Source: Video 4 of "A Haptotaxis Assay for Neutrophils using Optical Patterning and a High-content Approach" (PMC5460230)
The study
The authors use a laser to bind a fluorescein-tagged formyl peptide (a neutrophil chemoattractant) to BSA-coated glass in chosen patterns, cover it with agarose, and film and track human blood neutrophils as they migrate from a well punched in the gel into the space between agarose and glass.

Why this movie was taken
It shows cells on and around one bound-peptide gradient, 100 µm wide. Neutrophils are stained with the DNA dye LDS751 and appear bright on grey (epifluorescence, 10x objective); the peptide itself is not shown. Single panel. The two horizontal lines mark the limits of the gradient; the circle is an authors' overlay marking a position of interest. The legend does not mark the well edge or state the gradient's direction. Frames were typically taken every 5 s; the printed clock is hh:mm and runs from 00:00 to 00:23. The scale bar value is not stated for this movie; it is about as long as the 100 µm strip is wide.

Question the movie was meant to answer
How do neutrophils move and distribute over time on the bound-peptide strip, including around the circle, compared with outside it?

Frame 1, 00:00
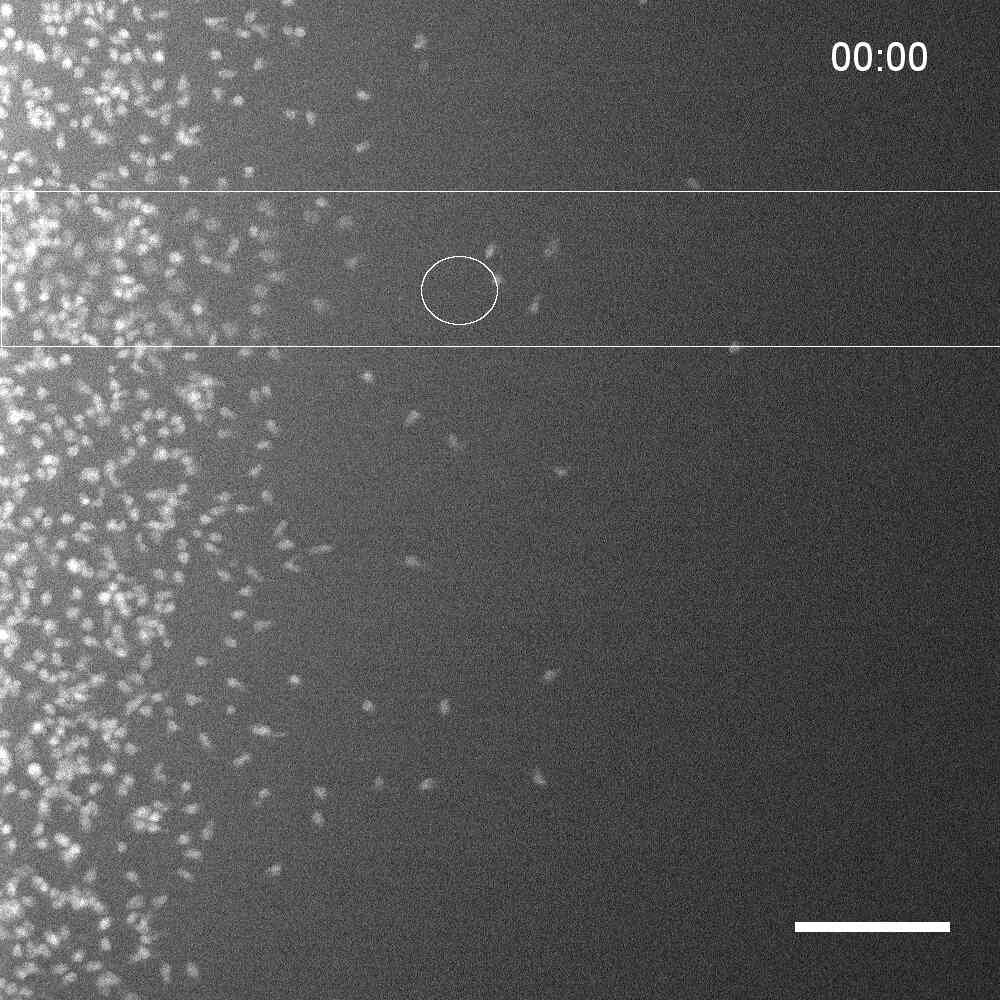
Human neutrophils are crawling out from a crowded source, presumably the well, into the thin space between agarose and BSA-coated glass. Neutrophils sense formyl peptides through FPR1, a Gi-coupled receptor that normally steers Rac-driven actin assembly at the leading edge while myosin II retracts the rear. Because this peptide is bound to the glass, a cell can read it only where its underside touches the strip. The experiment therefore asks whether an immobilised gradient can guide cells (haptotaxis), or merely changes their speed or adhesion. In the study's companion haptotaxis movie the peptide slopes from one boundary line to the next, so here it probably slopes across the strip, at right angles to the cells' outward path, though this movie does not mark it. LDS751 marks the cells but shows neither receptor signalling nor the lamellipodium.

Migration is already under way at 00:00. The population thins from a dense crowd to scattered pioneers both on and off the strip, so outward movement does not require the peptide; crowding and random motility could produce it. The main front is about equally advanced in both regions. The circled area is almost empty, with one cell at its rim and a few just beyond. Many strip cells near the front look dimmer and broader than neighbours outside, which may mean they have flattened on bound peptide, though focus or uneven staining could also explain it. Directional bias cannot be judged from one frame.

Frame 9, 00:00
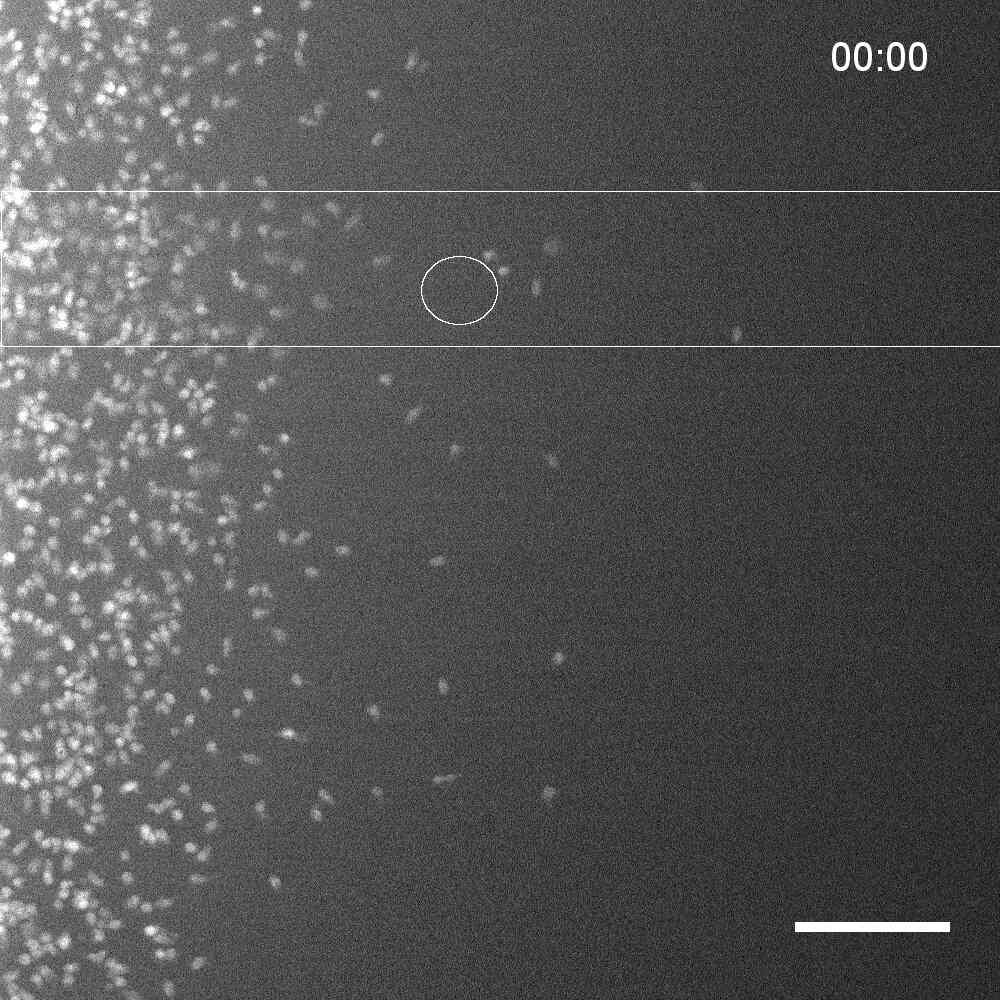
The neutrophils are crawling as individuals, not advancing as a sheet, and in this interval of under a minute the front barely shifts. Outside the strip, several pioneers move roughly 10 to 16 µm (using the 100 µm strip as a ruler), a normal amoeboid speed for neutrophils. Some head outward, others go sideways or hardly move, so they need no bound peptide to crawl; space ahead, confinement and random motility are probably enough.

On the strip, one cell near the front appears to advance up to about 20 µm, but the group just beyond the circle mostly creeps or moves across the strip rather than along it. The cell on the circle's rim moves slightly away, leaving the circle empty. A far pioneer at the strip's edge crosses into it, which one cell could do by chance. Strip cells near the front stay dimmer and broader, which makes momentary flicker unlikely and fits spreading on peptide, although a local focus difference remains possible. No haptotactic bias is evident yet.

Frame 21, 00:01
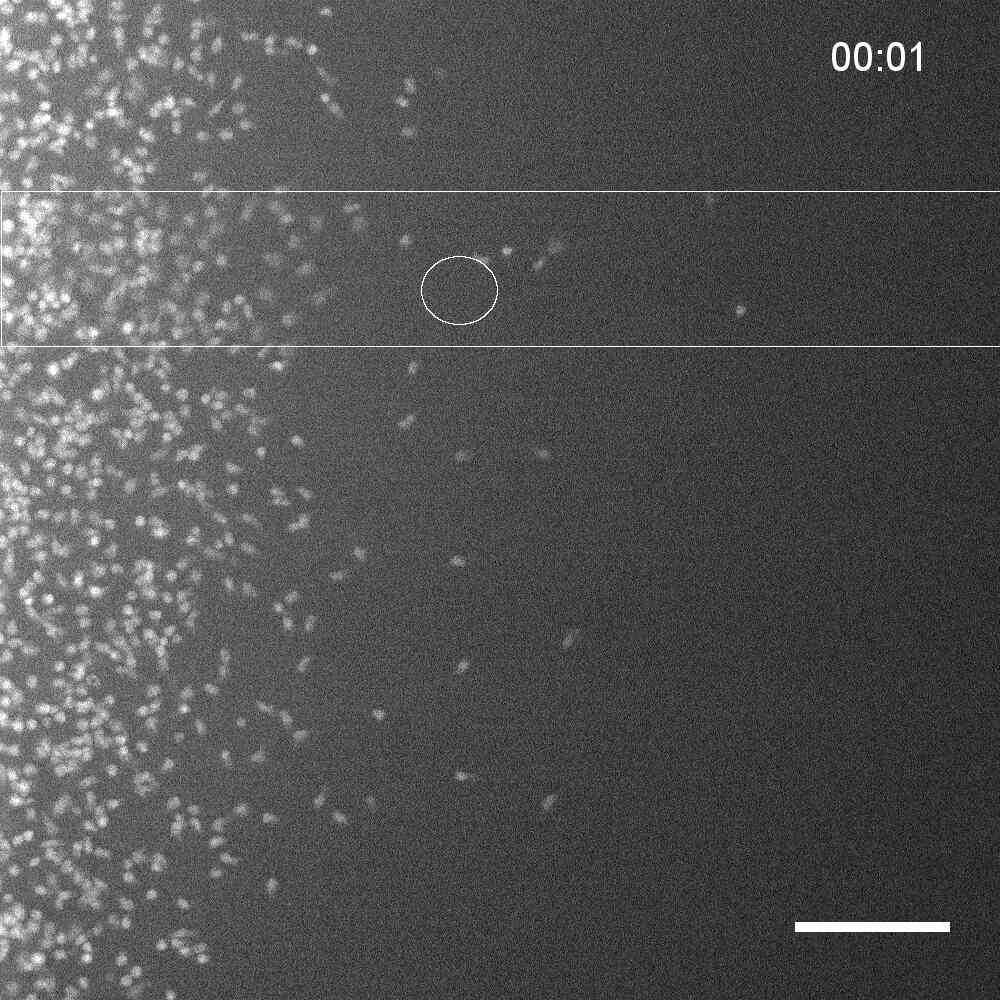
The neutrophils keep feeding singly into the open space, and the front creeps outward both on and off the strip, so cell supply and random motility still explain the spread. Off the strip, a tight cluster loosens into separate cells; several pioneers travel about 10 to 20 µm in roughly a minute, while others barely move or drift backward.

On the strip, one cell advances about 20 µm toward the circle, but its more spread neighbours barely move. Two cells beyond the circle travel about 13 to 15 µm across the strip; the other two hardly shift, leaving one at the rim of an otherwise empty circle. These cells are motile without consistently following the strip's long axis.

Of the two farthest pioneers, one crosses into the strip and the other moves deeper inside. Patchy FPR1 contact at the border could bias protrusion inward, but two cells cannot exclude chance. The dim, broad appearance persists in many strip cells, though compact, brighter ones lie among them, so any spreading response is not uniform.

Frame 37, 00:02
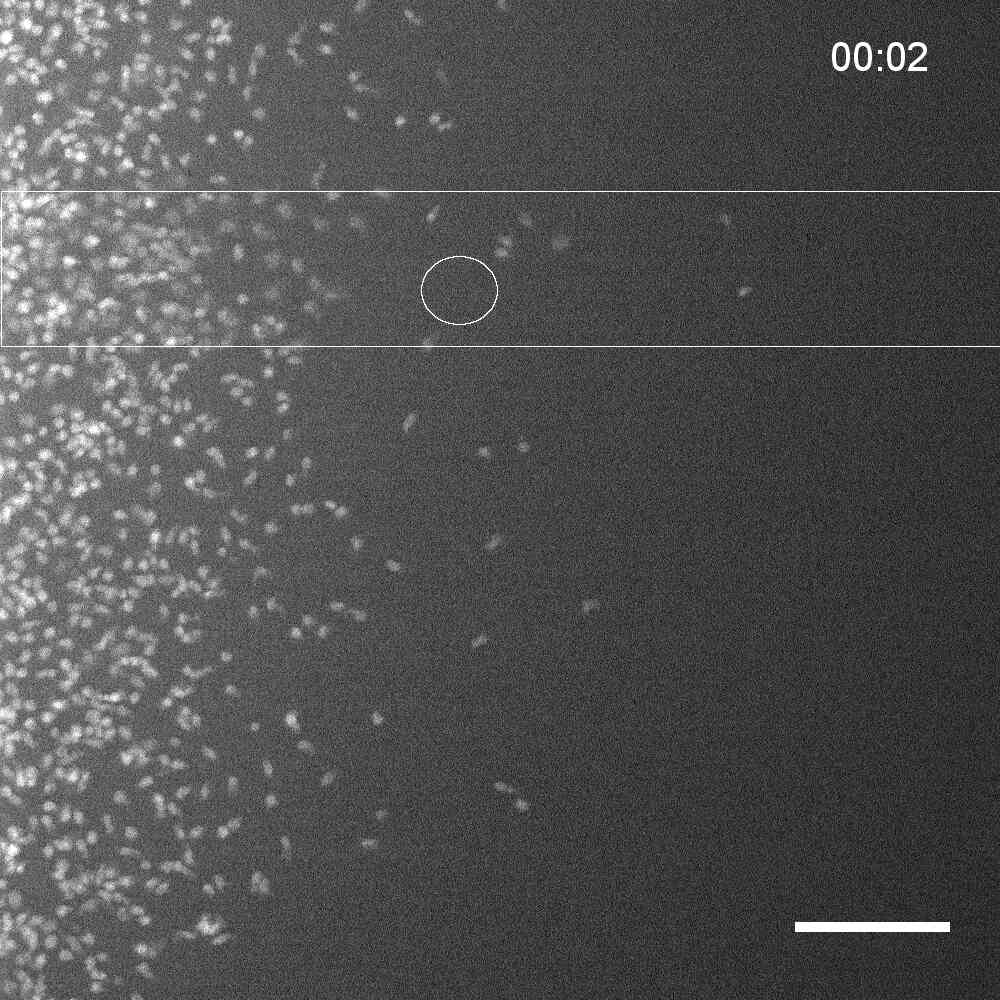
The neutrophils are still spreading one by one, but the motile cells on the strip turn across it more than they follow its length. Just beyond the circle, one cell crosses about 30 µm toward the upper border while its outermost neighbour barely moves, and the last rim cell steps about 13 µm away. The cell approaching the circle veers past it, leaving the circle empty. The broad, dim cells at the main strip front gain little ground, which would fit peptide-enhanced adhesion slowing them, though stalled cells also occur outside.

Off the strip, several pioneers move 19 to 27 µm, mostly outward, while two go back 14 to 18 µm, a mixture expected of persistent random walks.

Border traffic runs both ways: one outside cell reaches the lower border and one strip cell drifts to the upper. The far cell that had just entered moves about 17 µm, inward and outward along the strip. Local FPR1 contact could favour such entry, but the edge is not yet visibly trapping cells. If the peptide slopes across the strip, turning across it is what haptotaxis would look like: among 27 strip cells that can be followed, 13 drift toward the upper border and 4 toward the lower. The mean drift is only about 2 µm and varies widely between cells, so guidance is not established.

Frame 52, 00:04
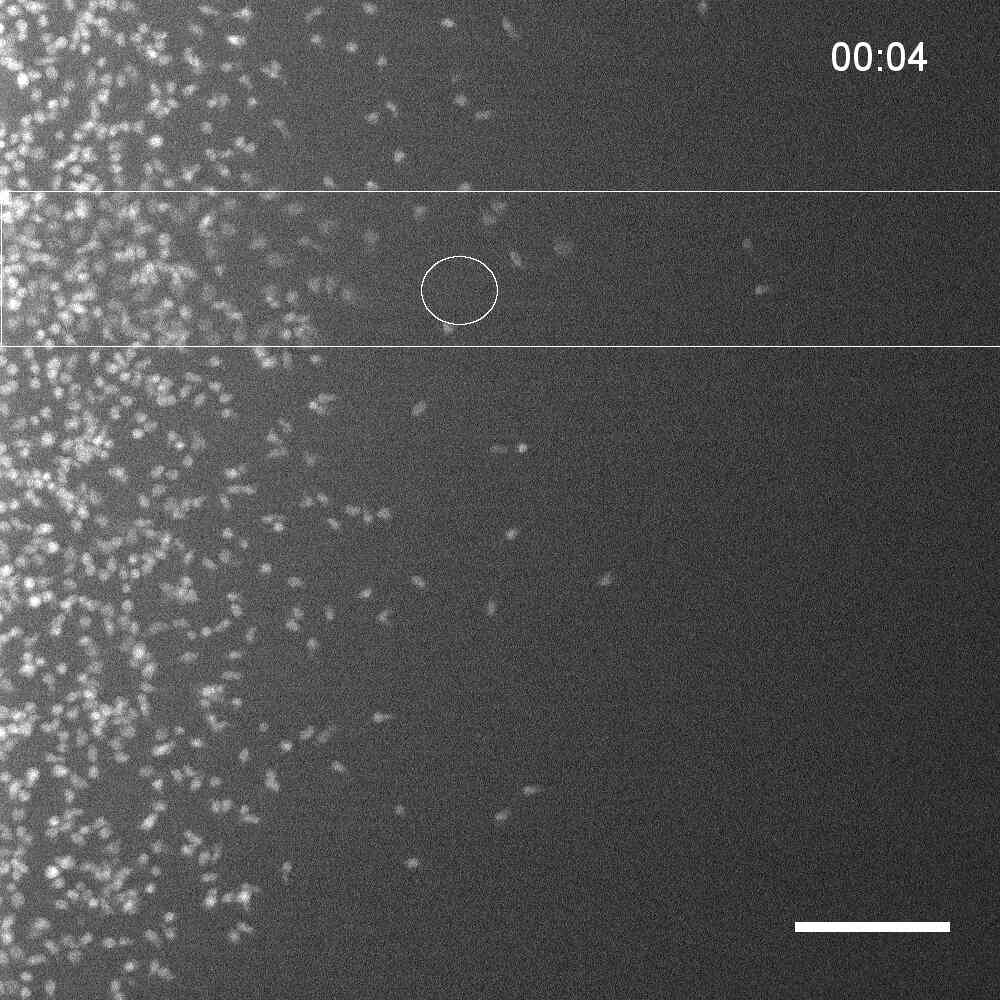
The neutrophils continue their individual random walks, and the strip now shows both outward and backward movement, so the bound peptide is not obviously pulling cells one way along it. The two farthest strip pioneers advance about 12 and 20 µm, the second also turning deeper inside. This fits persistent crawling or weak guidance; neither needs the other.

Near the circle, the cell that reached the lower border enters the strip and moves about 16 µm to the circle's rim. Of the group just beyond, two appear to move 17 to 18 µm across and back toward the crowd, one moves slightly outward, and the broad, dim outermost cell hardly moves. Firm peptide-dependent adhesion could probably hold that cell, but a cell off the strip is equally stationary.

Off the strip, several pioneers travel about 20 to 30 µm, and a distant one appears at the field's edge. Long-range exploration therefore does not require the strip.

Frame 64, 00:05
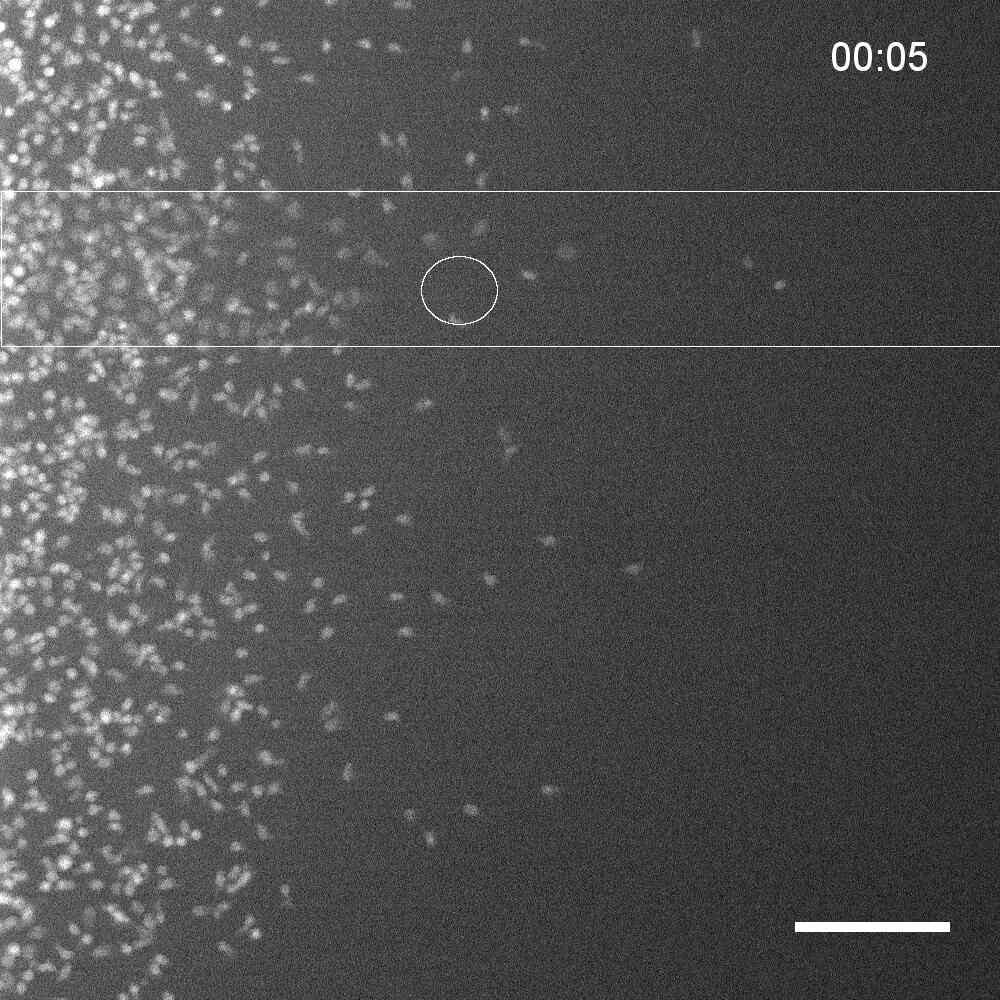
The neutrophils continue to explore individually. Strip cells still do not share a direction across the strip, with about as many drifting toward one border as the other, which argues against strong haptotaxis up or down a cross-strip slope at this stage. Along the strip most still drift outward, as cells outside do. The cell on the circle's rim advances only about 6 µm and now sits just inside. Of the group just beyond, one moves about 13 µm diagonally outward, the broad, dim outermost cell almost stays put, and one appears to leave across the upper border. Another cell appears to enter across that same border closer to the crowd, so the edge is neither a barrier nor a strong trap.

The two farthest strip pioneers each move about 12 µm, one outward and the other across the strip, deeper inside. Off the strip, two leading pioneers move 19 to 24 µm outward, while another reverses by about 20 µm. The broad cell's persistent slowness fits FPR1-stimulated integrin adhesion, but other strip cells move freely and a few outside cells also stall.

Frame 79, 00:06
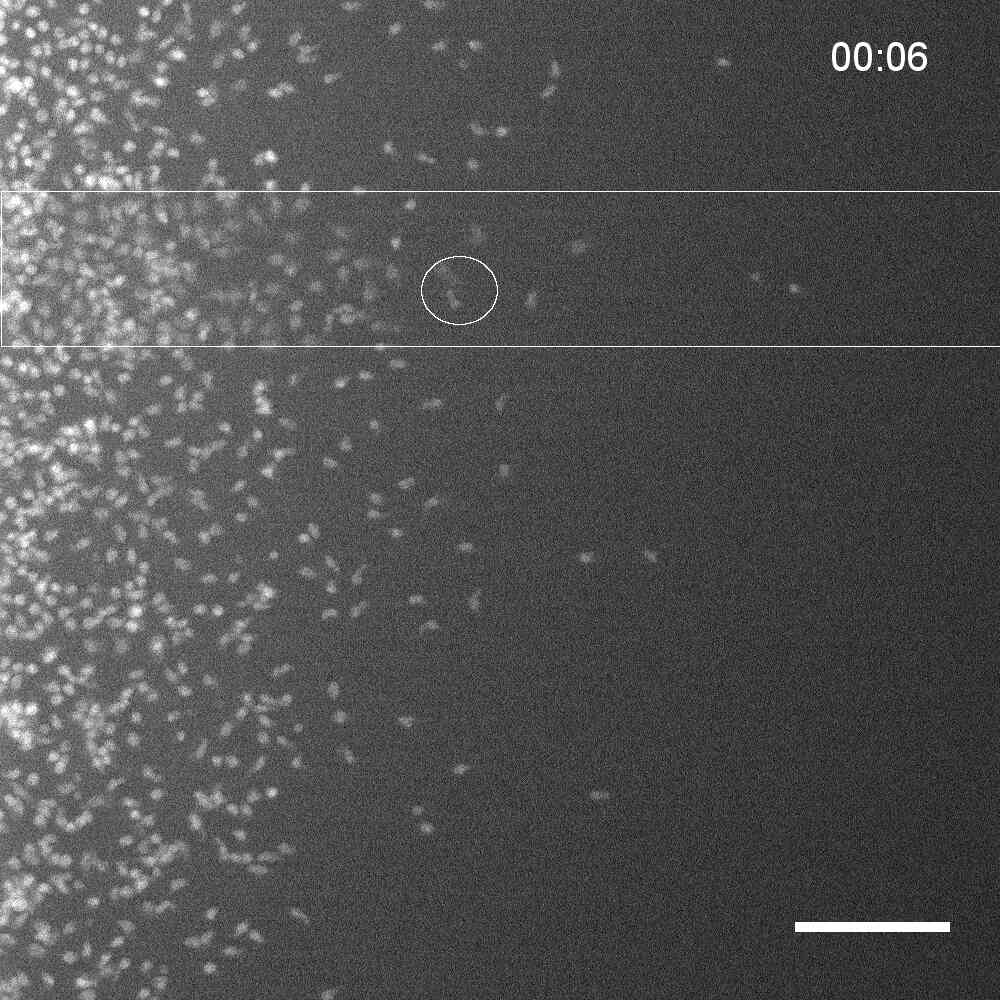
The neutrophils are starting to occupy the circle, approaching from opposite sides of the strip. The cell just inside the circle moves about 10 µm further in, while a dim, broad cell from the upper side appears to travel about 20 µm to meet it near the rim. If the peptide slopes one way across the strip, climbing it would send both cells toward the same border, so meeting in the middle is not simple haptotaxis. The cells could be attracting each other by secreted signals such as leukotriene B4, which stimulated neutrophils release to recruit others [PMC8262914], but chance crossing is enough to explain two cells.

Nearby strip cells stay uncoordinated: one moves about 16 µm across, another barely shifts. The outermost broad cell creeps 7 to 8 µm outward, so its adhesion slows rather than anchors it. The two farthest pioneers each gain about 10 µm.

Off the strip, leading pioneers cover about 14 to 32 µm, mostly outward, another moves sideways, and two neighbours separate in opposite directions. The fastest progress here is therefore outside, which gives no support to peptide-driven acceleration.

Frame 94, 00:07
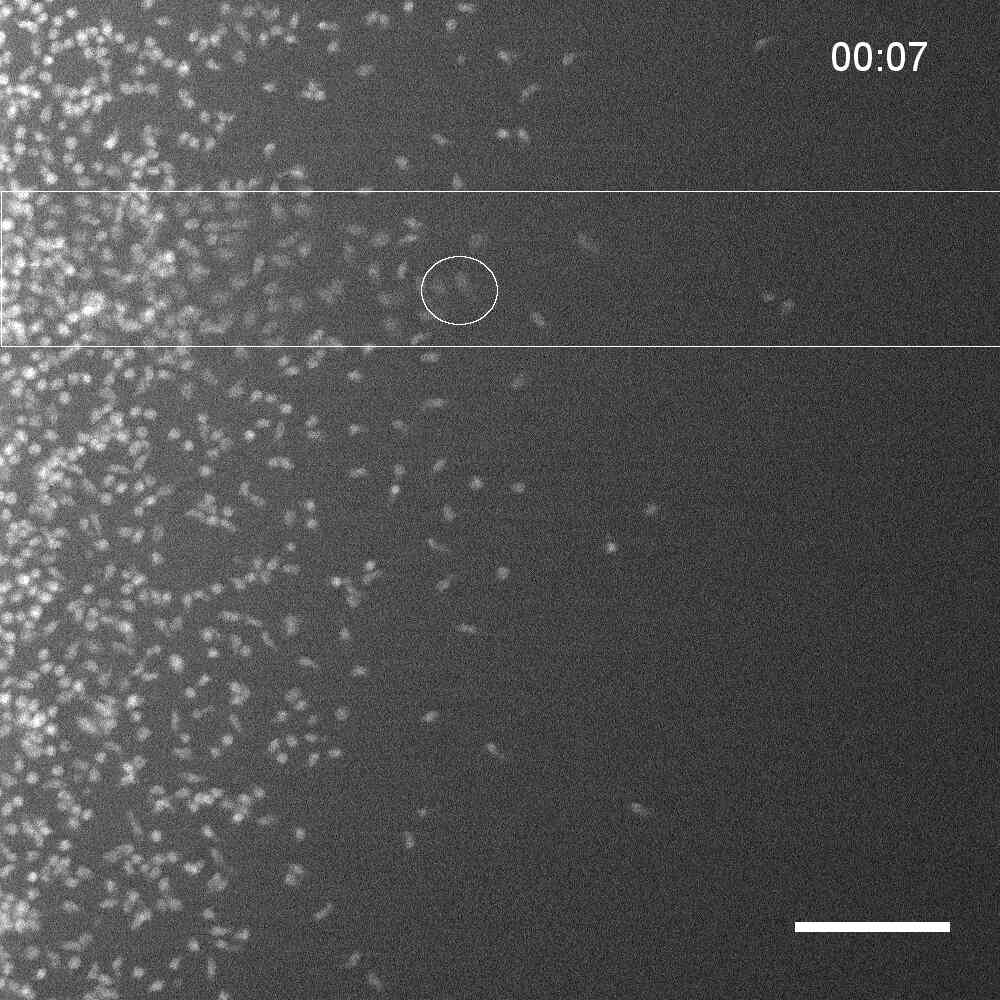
The neutrophils around the circle are now staying near it, turning over short distances while newcomers head in from the crowd side and from both borders. The two cells inside shift by only about 12 µm and remain there, both dim and broad, as a third reaches the lower rim. One of the two looked more compact on entering from the lower border, so its change fits spreading on bound peptide, probably through FPR1-activated integrins, although focus could contribute. The broad cell above the circle barely moves. Strip cells that can be followed travel about 8 µm per minute, against about 12 outside, so slower escape could raise local occupancy; it would not by itself aim the newcomers inward.

At the lower border, one cell appears to cross into the strip and another nears the edge; a cell also approaches from above. Ordinary outward spreading could supply these recruits from the crowd side, but less readily from both borders.

The two farthest strip pioneers travel about 12 to 15 µm, mainly across the strip, one slightly backward. Outside, leaders cover about 17 to 30 µm, mostly outward, though one goes sideways toward the strip. Peptide therefore looks like a brake so far, with no sign of a one-way guide.

